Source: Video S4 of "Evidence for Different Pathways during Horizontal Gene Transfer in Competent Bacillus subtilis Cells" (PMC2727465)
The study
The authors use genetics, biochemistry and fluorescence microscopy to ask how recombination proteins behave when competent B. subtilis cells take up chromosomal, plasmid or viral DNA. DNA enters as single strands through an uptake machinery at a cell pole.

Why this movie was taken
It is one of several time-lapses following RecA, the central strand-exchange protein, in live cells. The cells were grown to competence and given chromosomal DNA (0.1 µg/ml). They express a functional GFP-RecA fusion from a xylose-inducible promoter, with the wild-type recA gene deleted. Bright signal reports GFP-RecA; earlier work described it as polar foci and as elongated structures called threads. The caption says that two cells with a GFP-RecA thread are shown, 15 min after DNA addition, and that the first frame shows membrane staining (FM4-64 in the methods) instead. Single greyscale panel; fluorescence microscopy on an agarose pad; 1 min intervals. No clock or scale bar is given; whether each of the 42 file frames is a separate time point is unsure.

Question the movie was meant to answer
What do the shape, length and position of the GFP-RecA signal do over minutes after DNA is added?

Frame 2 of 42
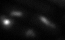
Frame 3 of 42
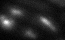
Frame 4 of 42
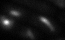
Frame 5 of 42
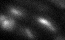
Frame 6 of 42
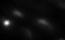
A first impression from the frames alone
RecA balance shifts from a site-stable polar focus to a distant patch. Seen: at first the polar focus is much the brightest assembly and the patch is barely visible. By frames 36-42 the patch is the brightest assembly and the focus is a weak core in haze. The notes put patch signal at about 0.3 of the focus's early and 1.3-1.5 times it late. The change is gradual and survives frame 40, when the focus briefly sharpens and the patch blurs. Known: DNA enters near a pole and RecA must then act on the chromosome. Inference: RecA may hand over from the entry site to a chromosomal site, either with the DNA, through the cytosol or by new loading at damage. A caveat is that wide-field blur can push light outside a measuring region, so part of the ratio could still be focal. The early halo touches the field edge, which would hide focus signal early and make the true shift larger.

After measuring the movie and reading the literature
RecA signal shifts from cell pole to patch
In one bacterium filmed after DNA was added, the repair protein RecA is at first mostly a bright spot near one cell end and about forty frames later is brightest in a patch in the far half of the cell, but the movie cannot show whether the protein moved there.

What cannot be tested comes first. Nothing marks the focus as a DNA entry site or the patch as chromosome, and there is no no-DNA movie, z-stack or bleaching control. So the cause is open.

What is seen, in one cell: the lower cell holds a bright RecA focus near its left pole and a patch in its far half. In frame 1 one outline runs about 45 px to an end wall, with no septum between the sites, while the same measurement finds the neighbour's septum easily. Every frame is rescaled to its own maximum, so only ratios within a frame count. Patch over focus rises from about 0.3 to 1.25-1.5, crossing 1 around frames 24-30. Small and large areas, a fit with a halo and half-cell sums agree, and the sharpest frames alone show it. The rise has dips, and the focus is not strictly still; it moves to the right with the other assemblies, probably in part by drift.

What it means is less clear. Measured against five references, the patch gains 2.2-3.7 fold, which uniform bleaching would not give. But the focus's loss depends on the reference. Against the threads it falls only to about 0.8, too little to supply the patch. Against the haze of the upper neighbour, the two sites together are nearly constant, as a transfer would give. A rough noise-based scale suggests that the focus and threads fade while the patch stays nearly level. I favour continued RecA supply at the patch while the rest fades. Handover from the pole stays possible, but the two sites do not vary in opposite directions and no bridge builds up.

The other movies do not repeat it cleanly. In S1 the balance moves the other way, towards the pole. S3 shows an outward shift that depends on where its touching pieces are divided. S2 has no separate patch.

The source paper uses S4 only for thread growth and shrinkage, warns in another legend that fading may be bleaching, and models RecA leaving its static polar position for the nucleoid. The nearest result I opened is RecX in competent cells: polar foci become rarer and nucleoid foci commoner within 30 min of DNA. Labelled DNA also meets RecA less and its locus more over an hour. What is left as new is one cell's time course at two separate RecA sites. It is a real, modest case of an expected redistribution, with no mechanism shown.

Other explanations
1. Handover of RecA or RecA-ssDNA from the uptake pole to the chromosome, about 25%. For: right direction, expected by the paper's model, and one of five references gives full conservation. Against: no anticorrelation of minute-to-minute deviations (-0.16 to 0.14 with threads; 0.67 and 0.38 with the haze references, which share frame-wide scaling noise), no lasting bridge (gap at most 0.17 of peak), and S1 runs the other way. The test is weak: one frame per minute and focus swings.
2. Unequal bleaching: a static focus bleaches, an exchanging patch is topped up by new or unbleached xylose-induced GFP-RecA, about 18%. For: focus and threads decline in step while the patch is flat. Against: it still needs resupply at the patch, so it overlaps with the best explanation.
3. Defocus, drift, cropping or scaling alone, under 5%: survives apertures, halo fit, backgrounds and sharpest-frame selection. Cropping of the early halo would make the true shift larger.
4. Patch in a separate cell, under 5%: no septum in frame 1, but there is only one membrane image and later division was not checked.
5. Repair of spontaneous or light-induced damage: not separable from the best explanation.

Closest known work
Nearest opened: PMC3527212 (passages). In competent B. subtilis, RecX-YFP cells with one polar focus fell from 27% to 13% and with one nucleoid focus rose from 46% to 72% over 0-30 min after DNA; polar foci stayed put, non-polar ones moved. Same pole-to-nucleoid direction; but RecX, and population counts.
PMC2727465 (opened; source): same strain; RecA leaves its static polar position and forms threads. No measured balance and no account of this cell.
PMC6156202 (opened): labelled DNA with RecA 26% at 15 min, 15% at 1 h; with a homologous locus 3-4% at 10 min, 7-9% at 1 h. Fixed populations.
PMC9769622 (passages opened): free RecA joins threads after a double-strand break; not competence.
PMC2216020, PMC8443446, PMC6028544: listings only. Kidane and Graumann 2005 (Cell), cited as the origin of the thread model: not opened, so it could contain a similar case.
Left as new: the time course of RecA at two separate sites in one cell.

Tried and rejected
Rejected as sole cause: display scaling, saturation and repeated frames; aperture, halo and background choice; focus swings; a septum between the sites.
Came out against or failed: tests for direct transfer (anticorrelation, bridge) were negative. My first claim that the focus can supply at most two-thirds of the gain did not hold: the top-haze reference gives 1.30. My claim that S3 clearly repeats and that S1 first rises did not hold with a moving boundary. The fit's split into core and halo was unstable, so only totals are used. One fit crashed on a naming error and was rerun. Noise-based brightness is a rough guide only.

